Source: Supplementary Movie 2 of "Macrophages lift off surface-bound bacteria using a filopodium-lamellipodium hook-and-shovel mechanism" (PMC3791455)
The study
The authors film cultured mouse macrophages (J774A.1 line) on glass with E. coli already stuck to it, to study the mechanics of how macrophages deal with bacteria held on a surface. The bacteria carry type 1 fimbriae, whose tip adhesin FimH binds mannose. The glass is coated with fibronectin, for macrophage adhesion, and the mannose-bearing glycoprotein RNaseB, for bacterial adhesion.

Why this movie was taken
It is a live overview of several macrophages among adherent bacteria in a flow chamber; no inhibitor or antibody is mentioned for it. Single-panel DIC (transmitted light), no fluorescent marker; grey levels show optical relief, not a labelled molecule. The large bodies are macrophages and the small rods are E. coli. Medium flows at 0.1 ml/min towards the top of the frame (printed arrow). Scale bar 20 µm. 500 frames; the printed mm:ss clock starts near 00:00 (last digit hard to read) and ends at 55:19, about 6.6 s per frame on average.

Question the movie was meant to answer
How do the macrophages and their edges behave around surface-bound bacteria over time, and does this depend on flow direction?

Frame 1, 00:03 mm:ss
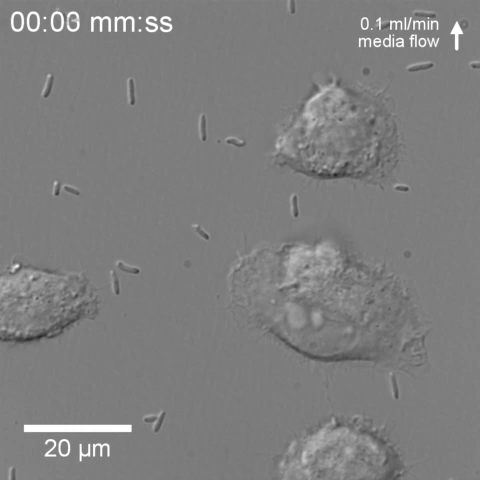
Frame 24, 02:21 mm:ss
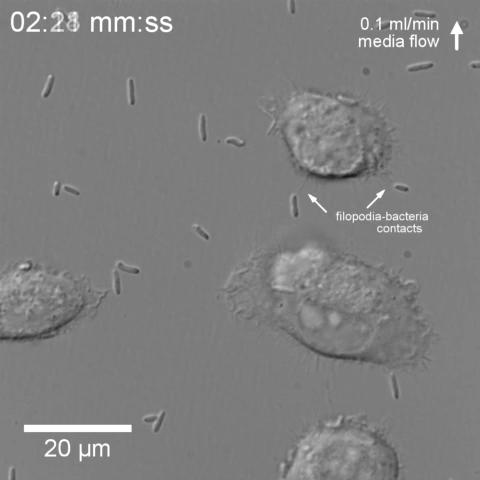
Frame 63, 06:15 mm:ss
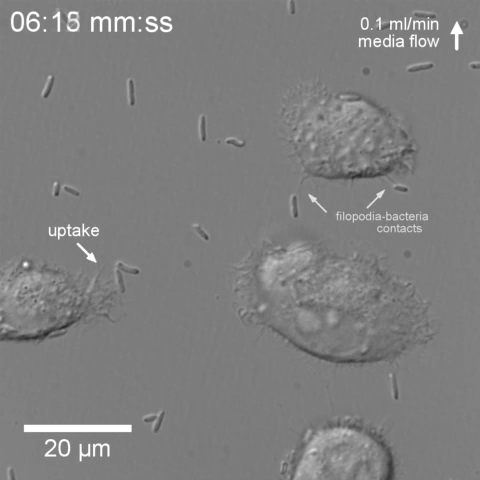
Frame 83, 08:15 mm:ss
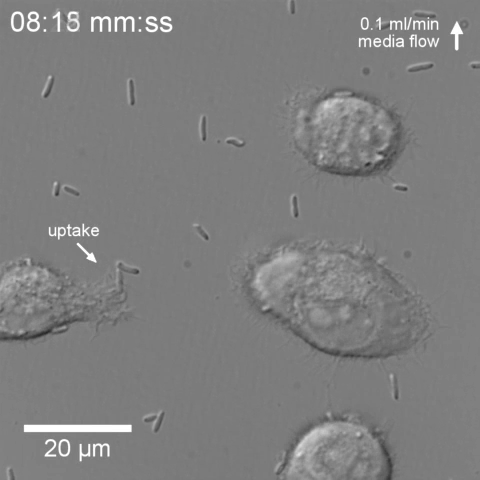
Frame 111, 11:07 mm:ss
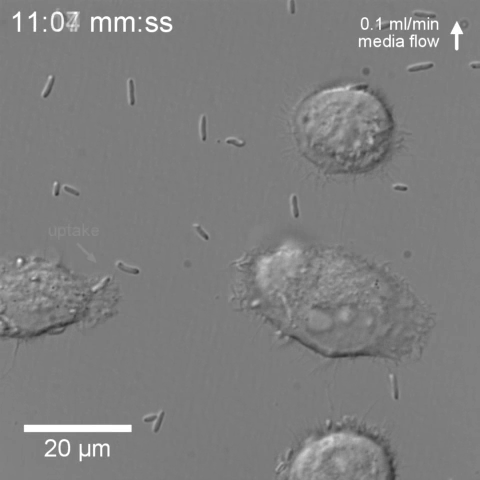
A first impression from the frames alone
The central macrophage's nucleus appears to turn by about a quarter turn while the cell forages. Seen: the line from the largest nucleolus to its neighbour lies roughly across the flow at the start. It is oblique by about frames 196-257 and points almost straight downstream by about frames 401-500. A third, smaller nucleolus seems to shift in the same sense. The cell's long axis changes much less, so the nucleus probably turns relative to the cell. The notes recorded only translation of the nucleus. Known: nuclei can rotate in cultured cells, commonly through dynein-microtubule or actin-coupled torque. Inferred: repeated front switching and the slow migration of a neighbouring organelle-rich mound could apply that torque. The quarter turn is a by-eye estimate, and some of it could be tilt in depth.

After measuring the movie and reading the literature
A foraging macrophage's nucleus turns a quarter turn
In one of the two macrophages that could be scored, the nucleus turned by about 80 to 95 degrees in 55 minutes inside a cell outline that hardly turned; the cause is unknown.

Limits first. One of two scorable macrophages turned its nucleus; the other, in Movie 3, did not turn it much. No label, z-stack or inhibitor is available, and the two causes proposed by the first reader did not pass the tests that could be run.

What is seen is solid. The central macrophage has three nucleoli of different sizes. At the start the largest and its neighbour lie across the flow; by the end they are stacked along it with the smallest on top. All three pairs turn anticlockwise. A triangle fit gives 29 degrees by frame 200, 57 by frame 400, a peak of 96 at frame 460 (51 min) and 81 at the end. With the nucleoli masked out, the rest of the nucleus also registers to 81 degrees, while static bacteria give -3. The cell axis turns about 7 degrees. The longest nucleolar distance shortens by about 8%, which allows perhaps 23 degrees of tilt, and the triangle keeps its handedness though it deforms a little. Drift is at most 2.4 pixels. The apparent step at frame 400/401 spans a clock gap of almost three minutes.

Why it turns is untested or unsupported. The nucleus also shifts in the cell, and the organelle-rich mound moves about 48 degrees around it. The two keep pace for some 40 minutes, but then the nucleus turns 40-50 degrees more with the mound nearly still. Slow trends correlate as any two drifts would; changes over 30 frames do not pass a circular-shift test for the mound (p 0.10), and only weakly, uncorrected, for the cell centroid (p 0.04, one of six tests). Front movement shows no relation at all (p 0.57-0.99). The cytoplasmic ring seems to turn only about 33 degrees, poorly measured. The link to foraging, bacteria or flow therefore remains open.

In Movie 3, under the same stated flow, two nucleoli hold their axis by eye for most of about 40 minutes; registration there was poor. Four other movies show no whole nucleus.

The source paper's passages and Figures 1-5 and 7 contain no nuclear motion. The closest paper opened reports Caco-2 nuclei rotating about 50 degrees per hour with their cytoplasm. The remaining novelty is a single macrophage example, and I found no earlier one in a limited search. This is a clear observation of a known behaviour, of modest interest. Many cells with labelled nucleus, centrosome and Golgi, with and without bacteria, would be needed.

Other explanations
1) Whole-cell turning: axis turns about 7 deg against 81-96; 2%. 2) Tilt or roll in depth: L-S ratio 0.92 allows about 23 deg of tilt if its true length is constant, and tilt alone does not turn all three pairs the same way; may add a little, as sole cause 2%. No z-stack exists to test it. 3) Independent nucleolar motion: nucleoplasm without nucleoli turns by the same amount and handedness is kept; 1-2%. 4) Camera rotation or drift: static bacteria -3 deg, drift at most 2.4 px; below 1%. 5) Rotation in bulk with circulating cytoplasm, as in Caco-2: ring turns less (33 deg) and poorly measured; 20%. 6) Fixed cell chirality: one cell only; late reversal of about 15 deg and the still nucleus of Movie 3 argue weakly against; 10%. 7) Flow torque: stated 0.06 pN/um2; steady flow does not easily give pauses and a reversal; 5% (inference).

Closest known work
Nearest: PMC12387757 (opened at passages): isolated Caco-2 cells in DIC; nucleus rotates with the cytoplasm, always clockwise, about 50 deg/hr for over 8 h, actomyosin-driven; it cites nuclear rotation in zebrafish melanophores and human fibroblasts (HFF, anticlockwise). Same: nuclear turning tracked by texture inside a stationary outline, similar order of speed (80-95 deg in 51-55 min here). Differs: macrophage among bacteria under flow, anticlockwise on screen, uneven with a late partial reversal, cytoplasm apparently lagging. PMC6373915 (opened at passages): mouse fibroblasts, Golgi position precedes nuclear orientation, ROCK-dependent; same: nuclear orientation linked to organelle position; differs: major-axis alignment over hours, not rotation. PMC6237597 and PMC9179490: abstracts only. Dynein-rotation papers recalled from memory were not found. What is left as new is only the cell type and setting: no macrophage example found, in a limited title/abstract search of open papers.

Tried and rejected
Against the reading: Movie 3 shows no large turn; fronts unrelated to nuclear turning, mound increments p 0.10, nucleus x position p 0.38; cell-axis increments rho -0.08; cytoplasm ring only about 33 deg at poor correlation; triangle residuals up to 4 px and scale down to 0.86; late reversal of about 15 deg. The earlier parametric p of 0.0002 for the mound used overlapping windows and is withdrawn. Technical: first S track was wrong after f400, redone with manual seeds; segmentation failed near f345-365, masked; Movie 3 registration depended on disc radius.

